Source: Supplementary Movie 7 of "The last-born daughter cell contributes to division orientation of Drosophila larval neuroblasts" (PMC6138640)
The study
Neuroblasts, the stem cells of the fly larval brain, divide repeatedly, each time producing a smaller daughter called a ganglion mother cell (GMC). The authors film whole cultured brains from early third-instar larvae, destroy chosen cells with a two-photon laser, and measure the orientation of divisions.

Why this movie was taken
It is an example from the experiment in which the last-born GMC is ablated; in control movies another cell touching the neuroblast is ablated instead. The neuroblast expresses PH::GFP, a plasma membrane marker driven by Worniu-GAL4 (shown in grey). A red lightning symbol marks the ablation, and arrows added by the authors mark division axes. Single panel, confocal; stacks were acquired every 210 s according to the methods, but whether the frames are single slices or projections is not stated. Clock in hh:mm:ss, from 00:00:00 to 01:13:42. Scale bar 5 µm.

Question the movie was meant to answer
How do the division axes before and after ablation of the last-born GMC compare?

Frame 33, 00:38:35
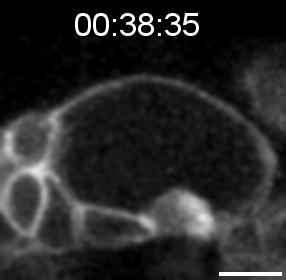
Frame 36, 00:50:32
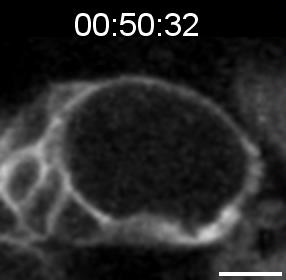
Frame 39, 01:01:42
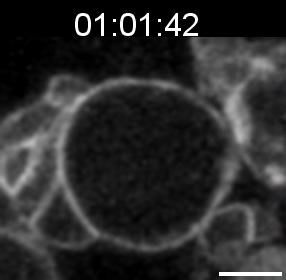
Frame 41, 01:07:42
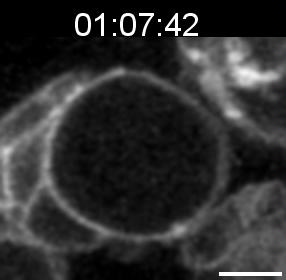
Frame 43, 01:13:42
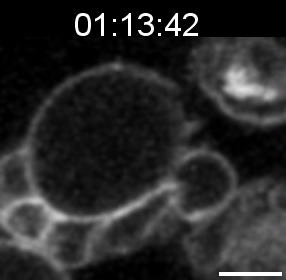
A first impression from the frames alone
Membrane-rich patch spreads to the future budding site before mitosis. Seen: a PH::GFP spot appears at the far-flank apex at 00:41:35. A bright, scalloped strip joins it to the base (00:50:32-00:56:31), and a broad dim thickening remains on that flank at 01:01:42-01:04:42. The new GMC leaves from the same sector, with the last thickening roughly within 20 degrees of the new axis. The notes compared only the 01:07:42 spot with the new pole and explained the thickening as oblique sectioning. Inference: the sector rich in membrane extensions, normally found on the last-born GMC contact, may have moved or spread after the GMC died and marked or followed the new basal pole. Alternatively, the folds are passive slack on the flank with fewest labelled neighbours.

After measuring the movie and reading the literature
Membrane folds persist after daughter-cell ablation, then vanish
After its newest daughter is killed, this one fly brain stem cell keeps a membrane-rich patch that reaches part of the way round to the side it later divides towards, but the bright patch leaves the plane shown before division, and whether it has anything to do with the new direction is untested.

First the limits: the tests that would decide this (whole-cell 3D patch angle, a polarity marker, many GMC-ablated cells) cannot be run on the released movies, and any causal role is untested.

A fly neuroblast normally carries a tuft of membrane tubules where it touches its newest daughter, the GMC. The first reader suggested that, after that GMC was destroyed, the membrane-rich zone crept to the place where the next GMC would form.

Part of this is real, in one cell. At 00:41:35 a bright spot lies on the far flank at 9°, apart from the basal clump at 55°. From 00:50:32 to 00:56:31 a scalloped strip joins flank and base; its brightest part is at 36-46°, with another mass at 70-77° by the corpse. The old axis was 90° and the new one 20°, so the richest folds lay between the poles, 16-26° from the new axis.

Continuity to budding is not shown. By 01:01:42, after a 5-minute gap and a change in the surroundings, the neuroblast is round and the bright masses are gone. The remaining band in frames 40-41 has a lower peak and greater width than sharp rim, as a tilted membrane would; frame 39 is ambiguous. The last spot, at 52-59°, is 32-39° off axis beside a neighbour.

Other cells are mixed. In GMC-ablated cells the patch is on the side of the next division in 3 of 3 (this movie, Movie 5, Fig. 2d) and nearer the new than the old axis in 2 of 3. But in Fig. 2d it is about 45° off, and in Movie 5 and Fig. 2d the off-centre position predates ablation. Intact Movie 8 has a lasting flank patch, in 12 of 14 sampled frames, yet divides beside the old GMC. Control Movie 6 keeps its folds at the bottom, by eye, yet divides about 100° away. These two still have a GMC, so they test the rule only indirectly.

The paper already states that tubules persist after GMC ablation and disappear on rounding, and proposes following their morphology. In the parts I read it does not describe this spread. I did not view Fig. 3, which shows GMC ablation with another marker. A later study sees membrane features move apically in prophase.

My conclusion: known tubules outlive the GMC, spread over a deformed flank in this cell and are lost on rounding; overlap with the next bud is probably incidental or due to a shared free flank (about 65%, inference). A steering role remains possible but unlikely on present evidence.

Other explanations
1. Displaced folds mark the new basal pole: about 15%. For: same side in 3 of 3 and nearer the new axis in 2 of 3 GMC-ablated cells. Against: 45° off in Fig. 2d; off-centre before ablation in Fig. 2d and Movie 5; bright folds absent from the plane before budding. No polarity marker, so order of events is untested.
2. The whole neuroblast rotates with its folds: about 15%, may overlap with 1. For: the authors could not exclude rotation. Against: corpse-side mass stays at 70-77° while the flank folds sit at 36-46°; but the corpse is not a mark on the neuroblast, so this is weak. One plane cannot settle it.
3. Debris or neighbour membrane outside the neuroblast: plausible for part of the 55-77° mass, which is continuous with the corpse; unlikely for the scalloped rim at 0-40° in frames 36-38, which forms the cell outline. About 5% as the whole explanation.
4. Oblique sectioning: favoured, about 75%, for the dim band in frames 40-42, less sure in frame 39, and not for the bright folds of frames 34-38.

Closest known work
PMC6138640 (opened; source and nearest): same structures, persistence after GMC ablation, loss at rounding, misaligned next division. Left as new: only the spread towards the far flank in one cell and its measured angle.
PMC8174105 (opened, passages): PH::GFP membrane features spread over the whole larval neuroblast in interphase and move to the apical pole in prophase; also filopodial extensions and progeny contacts. Same cell and marker, no ablation; does not favour a fold patch as a basal landmark.
PMC10331462 (not opened, abstract only): protrusions at the apical cortex on entry to mitosis.
PMC4978527 (not opened, abstract only): in ascidian epidermis a membrane invagination orients division through the centrosome; a precedent for the general idea.

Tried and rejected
Missing tests that could not be run: full 3D patch angle (only one plane is released), a polarity marker in the same cell, a correlation over many GMC-ablated cells. Automatic polar maps in Movies 5 and 6 were noisy and leaked into neighbours, so Movie 6 fold position is by eye. The patch detector works on a visible case: in Movie 8 it finds GMC-contact folds at about 91-112° in 14 of 14 sampled frames 17-43 and the flank patch in 12 of 14. Frame 43 segmentation leaked, so the new axis is the authors' arrow. My first summary of Movie 5 as 45-66° left out components at 77-84° and 32-34°; corrected here. Searches found no paper beyond the source on persistent folds after GMC loss marking the next pole.

